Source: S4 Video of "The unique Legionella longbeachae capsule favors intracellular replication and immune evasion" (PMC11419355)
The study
The authors ask whether L. longbeachae, a bacterium that causes Legionnaires' disease, makes a capsule, when its genes are transcribed, and what it does during infection of mice, amoebae and macrophages.

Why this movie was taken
It belongs to a set of four on a dual reporter for transcription of the capsule transporter operon. Human THP-1 cells, differentiated with PMA into adherent macrophage-like cells, were infected for 1 hour (10 bacteria per cell) with wild-type L. longbeachae, then washed. Here the bacteria carry the negative control plasmid: constitutive mKate2, plus two sfGFP copies whose capsule promoters are replaced by triple stop codons. Yellow: mKate2, marking bacteria; blue: nuclei (Hoechst); red: cell membrane (CellMask Deep Red). The GFP channel is not shown here. Single panel, live confocal imaging, 40x, one frame per hour from 2 to 23 hours post-infection; no clock or scale bar in the frames.

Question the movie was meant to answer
Where is the constitutive mKate2 signal of the control bacteria relative to the THP-1 cells, and does it change over the infection?

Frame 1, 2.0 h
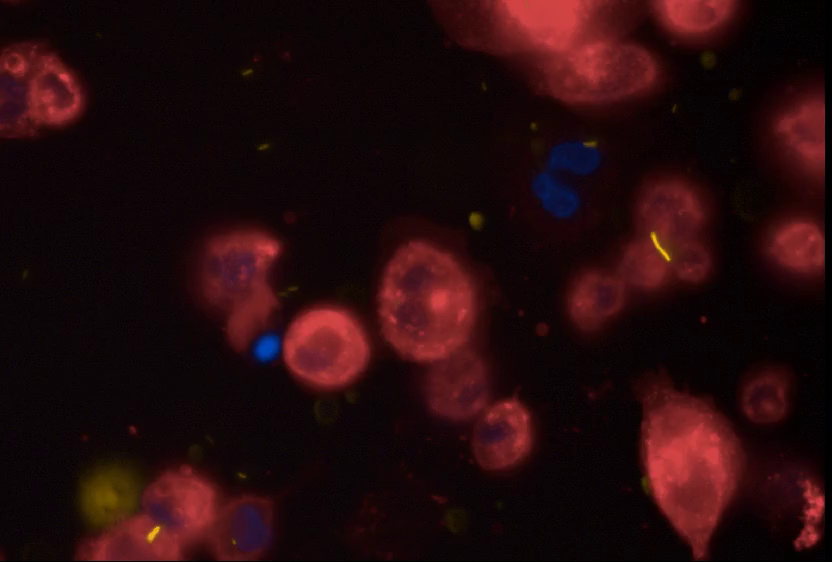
Macrophage-like THP-1 cells are at the start of an infection that *L. longbeachae* normally turns to its own use. In other work, the bacterium is engulfed, injects effectors through its Dot/Icm secretion system and multiplies in a membrane-bound vacuole (PMC10100730), and *Legionella* finally leaves the spent host. These control bacteria make mKate2 constitutively, so its signal reports where bacteria are and roughly how many, not capsule transcription; their sfGFP copies lack promoters. The movie asks whether that signal stays sparse or builds up within host cells.

At 2 h, one hour after washing, bacterial load is low. Short single rods lie mostly in the spaces between macrophages, probably left over after the wash. A few overlap host cells, including bright rods in the cluster at the lower left and one rod at the edge of a pair of nuclei toward the upper right, with blurred mKate2 bodies beside it. One long filament, probably a bacterium that grew without dividing, lies across a group of small macrophages; a single plane cannot show whether it is inside or on top. No macrophage holds a packed bacterial colony. Most hosts are rounded with CellMask-bright margins and internal membranes, and one is tapered. A small, intensely Hoechst-stained nucleus suggests one cell is already dying. The nuclear pair has almost no CellMask around it, but its nuclei are large and evenly stained, so it could be a flat binucleate cell as easily as damaged ones.

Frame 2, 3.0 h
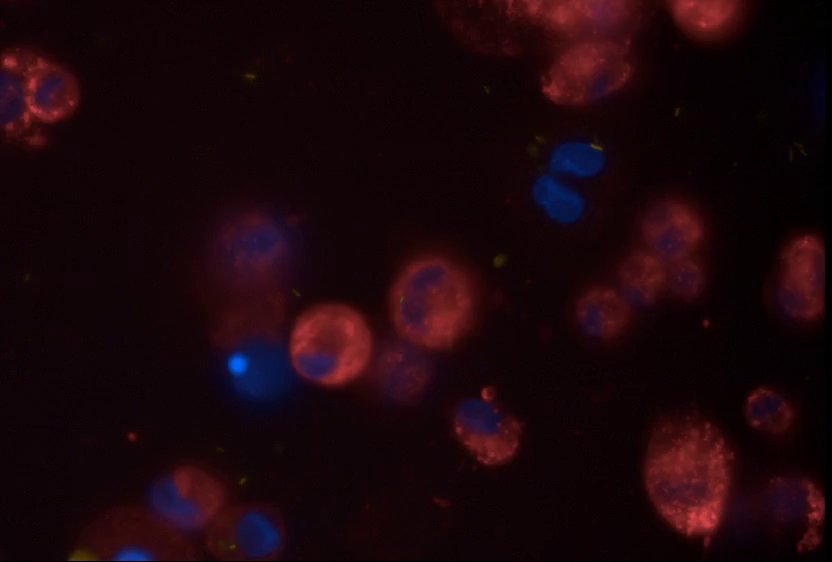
The bacteria have not yet begun a visible expansion: mKate2 still marks scattered short rods, mostly between macrophages. A few overlap hosts, in the lower-left cluster, at the edge of the CellMask-poor nuclear pair, and now at the nuclear margin of the large central macrophage, where none was visible at 2 h. That last rod may have just been taken up or come into focus. This fits the early phase known from other *Legionella* infections, when bacteria remodel their vacuole before multiplying. The long filament is gone from the group of small macrophages, which remain in place. It probably detached or left the focal plane; digestion within an hour is less likely, so it gives no evidence of uptake.

The macrophages are meanwhile internalising membrane. CellMask has shifted from a smoother, brighter stain towards fine puncta, clearest in the formerly tapered cell, probably as endocytosis carries the dye into vesicles. That cell has also largely retracted its tail and become rounder, and a smaller cell near the centre now bears a bleb-like bud. Hoechst shows more clearly in several nuclei, through continued dye entry or a focal change. The nuclear pair and its rod persist together, its nuclei still uncondensed, so its state remains open.

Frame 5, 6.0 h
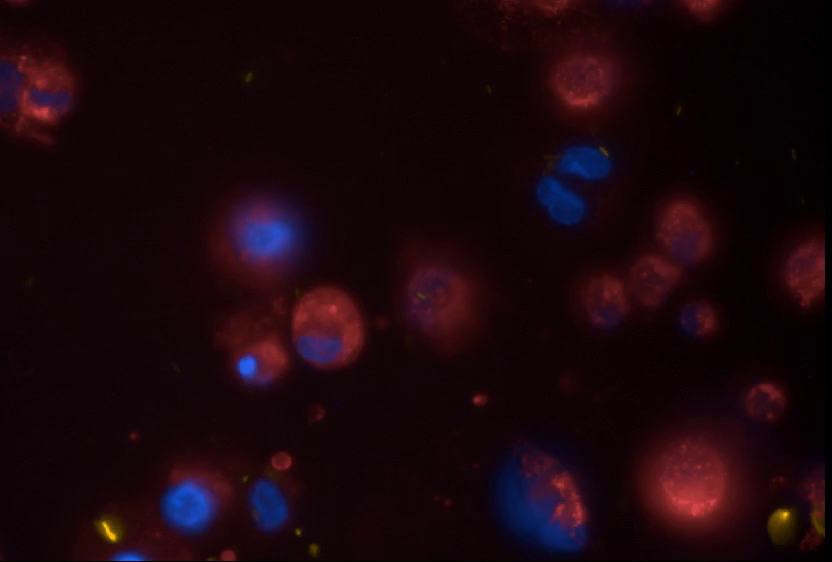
The bacteria still show no clear intracellular growth. mKate2 marks much the same scattered rods, and those between macrophages hold their places from hour to hour, so they are probably stuck to the substrate and not dividing detectably. The large central macrophage keeps one rod over its nucleus from hour to hour. The rod stays with this cell and turns slightly, so it is probably internalised or firmly attached, yet it remains single. The CellMask-poor nuclear pair likewise keeps its rod at the edge of one nucleus, with fainter bodies alongside, and neither increases. The larger, brighter mKate2 bodies at the lower left and lower right arrived or shifted between hours, which suggests drifting bacteria or clumps more than replication in place.

Several hosts are deteriorating. In the lower-left cluster, macrophages lose much of their CellMask while their nuclei brighten and round up by 5 h, probably because failing membranes admit more Hoechst. The small blebbing macrophage leaves its original place after 5 h, shedding its bleb. With so few bacteria, this damage cannot be attributed to infection; stress from culture, dyes or imaging could contribute.

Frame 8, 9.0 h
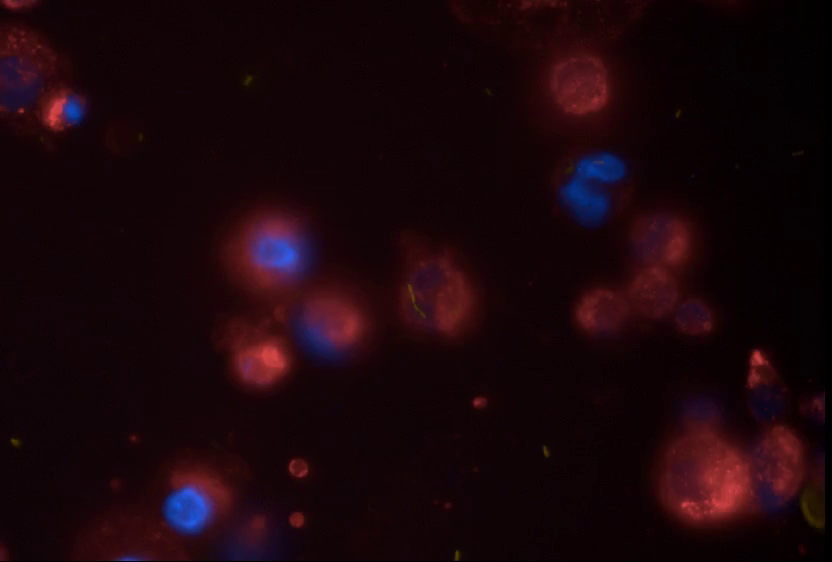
The bacterium associated with the large central macrophage has begun to grow. Its single short rod is about one and a half times as long at 7 h, longer again and bent by 8 h, and by 9 h forms a kinked strand about four times its 6 h length along the nucleus. It is probably dividing with daughters still end to end, or filamenting. Tilting into focus could explain part of the gain, but less easily a steady increase by roughly half each hour, which would be a doubling about every 1.5 h. Fixed rods between macrophages do not lengthen, so growth appears to depend on the host, which strengthens the case that this rod is internalised. The delay fits a *Legionella* remodelling its vacuole before replicating.

Most other macrophages still show no bacterial build-up. The nuclear pair draws closer inside one dim CellMask outline, as a single binucleate macrophage would, and carries its rod with it. Near the centre, one rounded host blurs as its nucleus brightens, probably failing or lifting off, without a visible bacterial load. The large half-Hoechst-filled body is gone by 7 h, and oval mKate2 bodies appear briefly at 8 h, consistent with drifting dead cells and clumps.

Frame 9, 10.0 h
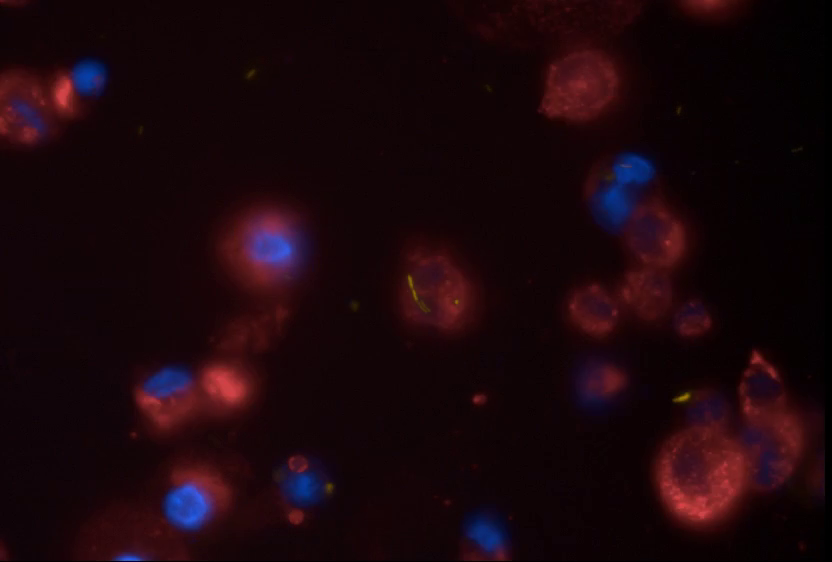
The bacteria in the large central macrophage are now multiplying, not only elongating. The mKate2 strand has thickened into distinct segments, and its lower end has split into what look like two rods side by side, which favours division with daughters still close together over the single filament considered at 9 h. A small mKate2 spot also appears on the far side of the same cell, perhaps a separated daughter or another bacterium entering focus. The host keeps its shape and CellMask puncta, so it still tolerates this growth. Fixed rods between macrophages remain short.

Elsewhere, movement dominates. The binucleate, CellMask-poor cell shifts against a small macrophage and its faint rods travel with it, so they are attached to or inside it; moving as a unit, with a dim CellMask rim around both nuclei, it need not be dead. Two rounded macrophages near the centre, one of them the cell blurred at 9 h, now lie farther toward the lower left, one having moved about two cell widths within the hour. In the lower-left cluster, another blurred host has left its place, and a Hoechst-bright body appears nearby. The bright mKate2 clump beside the lower-right macrophages is new within the hour, so it probably drifted in.

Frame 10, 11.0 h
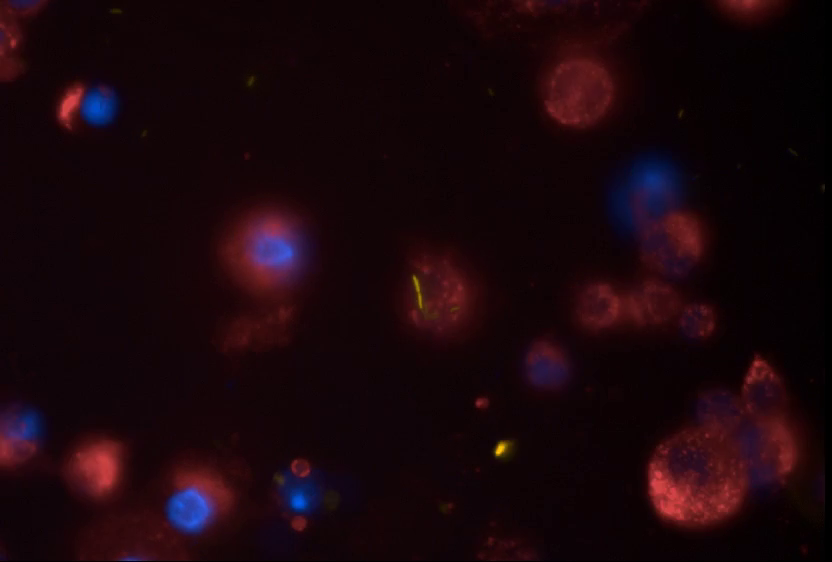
The bacteria in the large central macrophage keep growing and are probably starting to spread within their host. The main mKate2 strand is straighter and visibly segmented, as expected of rods dividing end to end, while the paired rods at its lower end have become faint and displaced, probably separated and tilted out of focus. The small spot across the cell now looks like a short, dim rod, but one focal plane cannot give a reliable count. The host stays attached with CellMask puncta, and fixed rods between macrophages remain short, so visible growth is still confined to this cell.

Other hosts are changing place. The Hoechst-bright macrophage and its CellMask-rich neighbour at the lower left shift together by about two cell widths; hourly frames cannot tell crawling from drift of loosened cells. The binucleate cell blurs as it moves out of the focal plane, so its rods cannot be followed. One dying nucleus nearer the lower left shows a smaller, brighter core, consistent with chromatin condensation. The bright mKate2 clump beside the lower-right macrophages is gone, and a similar one lies in open space, probably the same clump drifting.

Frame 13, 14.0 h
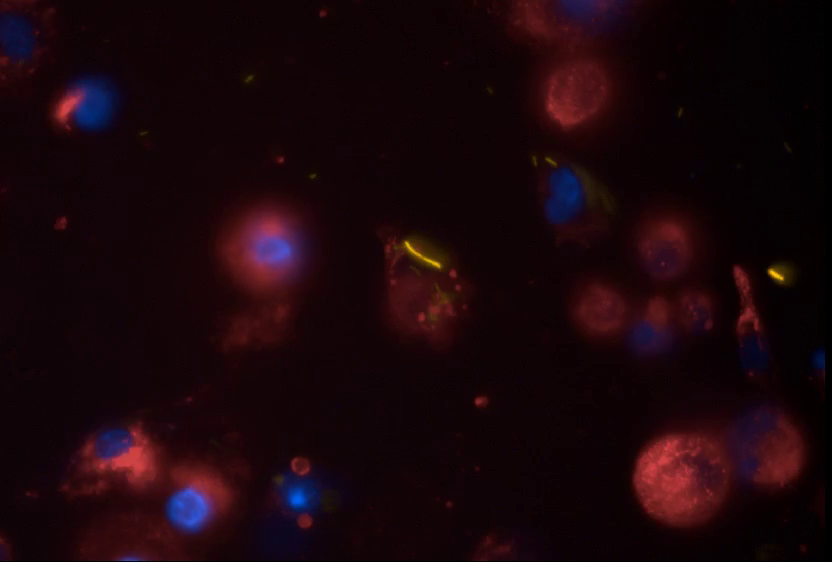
The bacteria in the large central macrophage keep building up. The main mKate2 strand brightens and lengthens modestly, by about a quarter, and is carried to the host's upper edge by 14 h. A diffuse mKate2 haze surrounds it and several fainter bodies lie near the opposite side, probably other bacteria out of focus, perhaps daughters. The host meanwhile becomes irregular and extends a CellMask-rich projection, so it may be crawling or starting to fail; there is no clear release of bacteria.

The binucleate, CellMask-poor macrophage at the upper right probably carries a second growing group. It moves back into focus from 12 to 13 h, so it has shifted position repeatedly rather than simply detaching, and by 14 h mKate2 haze along its flank has more than doubled since 13 h. This cell has had rods with it since 2 h. Two rods at its edge may lie outside it, and refocusing could explain part of the gain. Fixed rods elsewhere stay short.

Several hosts remain active: a slender macrophage beside the lower-right pair elongates, a small neighbour probably joins the central-right group, and the lower-left CellMask-rich macrophage spreads with fine trailing threads, so its earlier shift was probably at least partly crawling.

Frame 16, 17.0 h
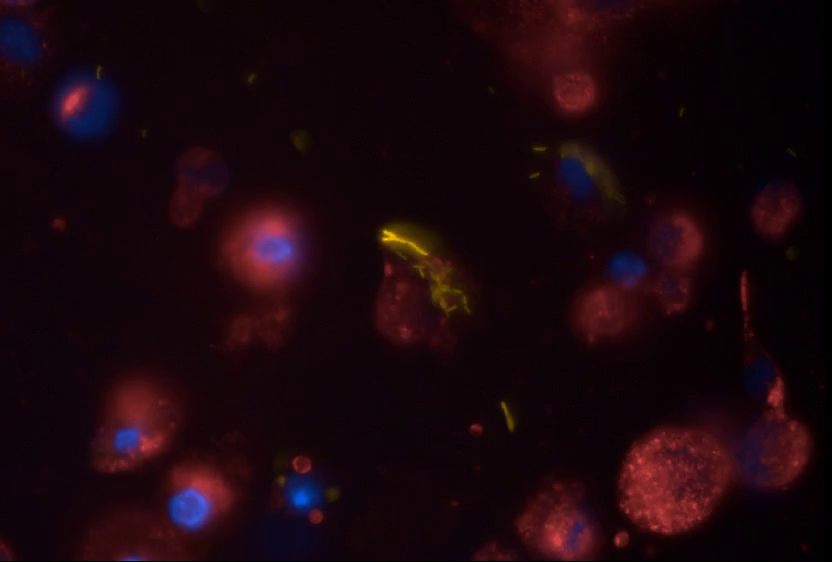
The bacteria in the large central macrophage have formed a substantial colony. The faint mKate2 bodies opposite the main strand at 14 h gain signal hourly and resolve by 17 h into a tangle of many segmented rods, supporting continued replication, although some may have come into focus. The main strand barely lengthens, but its end now forks, as if rods are separating side by side. CellMask seems concentrated in the rest of the cell, but bright mKate2 hides it where bacteria lie: the companion movie of this field, without that overlay, shows CellMask vesicles and margin around strand and tangle. This favours bacteria enclosed in the host over open release.

The binucleate upper-right macrophage probably carries a second colony: its mKate2 haze sharpens into a crescent that brightens hourly and stays with the nuclei as the cell shifts, inside a thin CellMask outline. Rods fixed between cells remain short, but free bacteria about three times as long appear at different places in open space at 16 and 17 h, probably drifting filaments.

The lower-left macrophage withdraws its threads and becomes more compact by 15 h, its nucleus looking smaller and brighter afterwards, so its spreading was brief. The slender cell shifts its body toward the lower-right pair, trailing a thinning tail, which suggests crawling.

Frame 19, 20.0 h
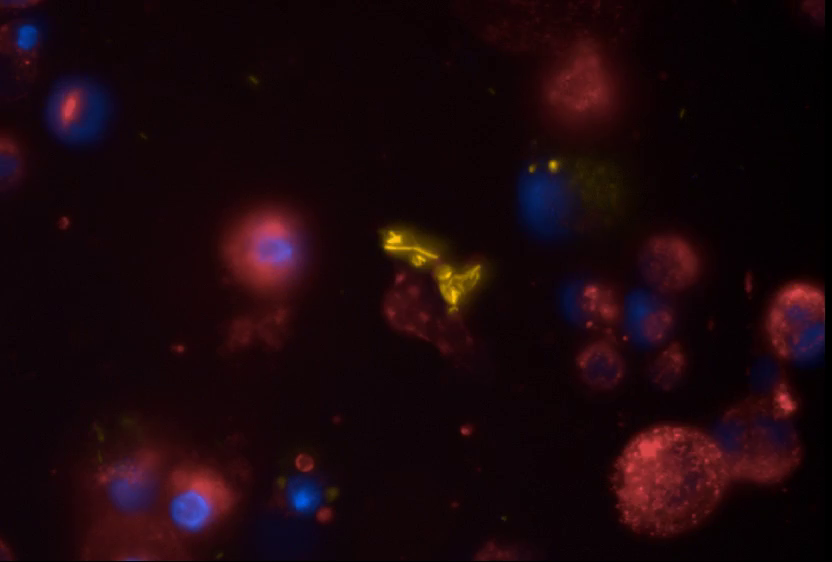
The colony in the large central macrophage is becoming denser while its host changes shape around it. The open tangle of rods packs into a compact, brighter mKate2 mass by 19 to 20 h, and the main strand thickens at one end, consistent with further division plus crowding; total mKate2 in this cell about doubles from 17 h. The host draws out a faint CellMask tail. The bacteria seem to lie beside the visible CellMask, but the companion view of the same field without mKate2 shows CellMask continuing around the strand and along the outer edge of the mass. They are therefore probably still enclosed, and they do not disperse.

In the binucleate upper-right macrophage, nuclei and mKate2 crescent blur and broaden together, probably as the cell rounds or lifts. Its signal stays above the 17 h level, consistent with a lasting second colony, but rods cannot be counted. Faint rods appear beside the lower-left macrophage from 18 h, after that cell changes shape, a possible third site.

In the central-right group, one macrophage breaks into CellMask-bright vesicles at 18 h beside a bright, lobed nucleus and without visible bacteria, resembling apoptotic fragmentation. At the lower right, an elongated macrophage arrives at 18 h and has probably rounded up nearby by 19 h, while the slender cell's tail is reduced to a detached remnant.

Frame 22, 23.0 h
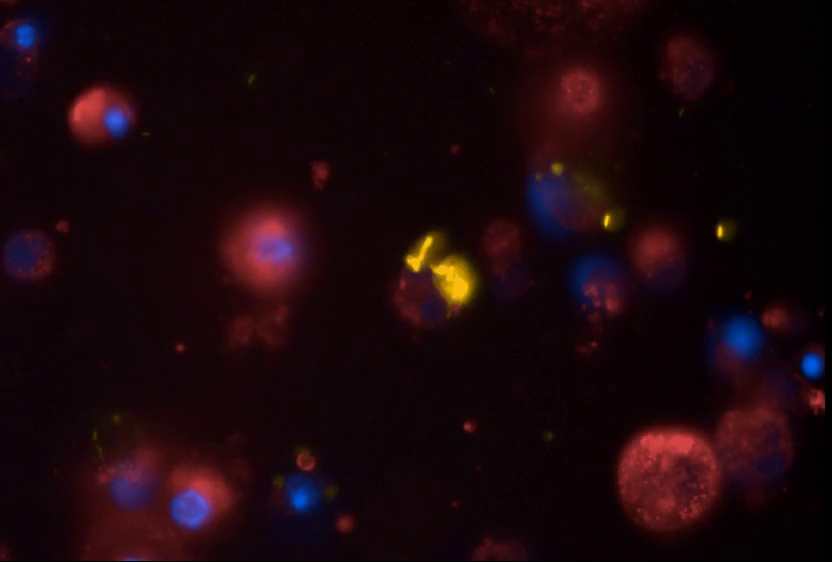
The colony in the large central macrophage keeps growing, and its host then rounds up around it. Up to 22 h the main mKate2 strand stays stretched and kinked while the neighbouring mass enlarges. By 23 h the host has lost its tail and become compact, a dim nucleus shows beside the bacteria, and strand and mass have swung inward with it. This shared movement, with CellMask around much of both groups in the companion view of the field, supports bacteria still enclosed, although one end of the strand points outward and may protrude. Rounding within an hour suggests cytoskeletal collapse or detachment, perhaps before lysis, but no rods visibly escape from this cell.

Bright mKate2 bodies appear near other macrophages at 22 and 23 h, probably drifting bacteria or clumps of unknown origin. The binucleate upper-right macrophage keeps its broad mKate2 signal beside its nuclei but stays too blurred to count, and the faint lower-left rods do not expand. Several central-right cells shift or disappear, consistent with poor adhesion.

Over the movie, mKate2 thus goes from scattered rods to a dense colony in one host and a probable second colony in another, while rods fixed between cells stay short.

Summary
In other work, *Legionella* taken up by a macrophage remodels its vacuole, multiplies inside and finally leaves the spent host. Here, at 2 h, mKate2 marks sparse rods, mostly between THP-1 cells. From 3 to 6 h a single rod stays with the large central macrophage, with no clear growth. From 6 to 9 h it lengthens about four-fold, a doubling roughly every 1.5 h. By 10 to 11 h it is segmented, consistent with division end to end. By 17 h a bright strand and a tangle of rods occupy one side of the cell, and by 20 h the tangle has packed into a dense mass. The host becomes irregular from about 13 h and is rounded and compact at 23 h, with the bacteria still clustered and no visible escape. A second macrophage at the upper right, binucleate and poor in CellMask, has rods with it from 2 h, moves with them, and from 13 to 18 h probably builds a second colony, later too blurred to count. Rods fixed between cells remain short, though longer free filaments drift through. Many other macrophages round up, fragment or detach without a visible bacterial load.

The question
Constitutive mKate2 begins as scattered rods, mostly outside macrophages (2 to 6 h), and becomes concentrated in one clear growing colony in a macrophage (11, 17 and 23 h) and probably a second in another (14 to 23 h). The signal remains visible throughout and increases where bacteria accumulate, while fixed isolated rods stay short. The movie answers clearly that the signal's distribution changes. It answers only partly whether the bacteria are intracellular, because a single plane cannot separate inside from attached. Inside is favoured by the colony's lasting association and shared movement with its host, and by CellMask around it in the companion movie of the same field, where mKate2 does not hide the membrane. One or two colonies cannot give an infection rate. Without the GFP channel, this movie says nothing about capsule transcription or reporter background.

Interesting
1. The colony starts as an elongating strand and later has two parts, a strand and a packed mass. The bacteria may be slow to separate, or may occupy two vacuoles or have entered twice. I am fairly sure of the two parts, unsure of the cause. Confocal stacks every 10 minutes, with vacuole and septum markers, would test this.

2. Many macrophages fail without visible bacteria, including the one that fragments at 18 h, while the CellMask-poor binucleate cell, easily mistaken for dead, goes on to carry a probable colony. The failures could be bystander death, out-of-focus infection, or stress from dyes and light. The damage is clear, its cause uncertain. Uninfected and Dot/Icm-mutant controls with caspase and membrane-permeability reporters would separate these.

3. The heavily loaded host keeps its colony together through rounding at 23 h, having tolerated growth for over 12 h. Rounding may precede lysis and release, but this is a guess from one cell. Imaging beyond 23 h, with a cytosolic host marker and gentamicin protection, would show whether and when bacteria escape.

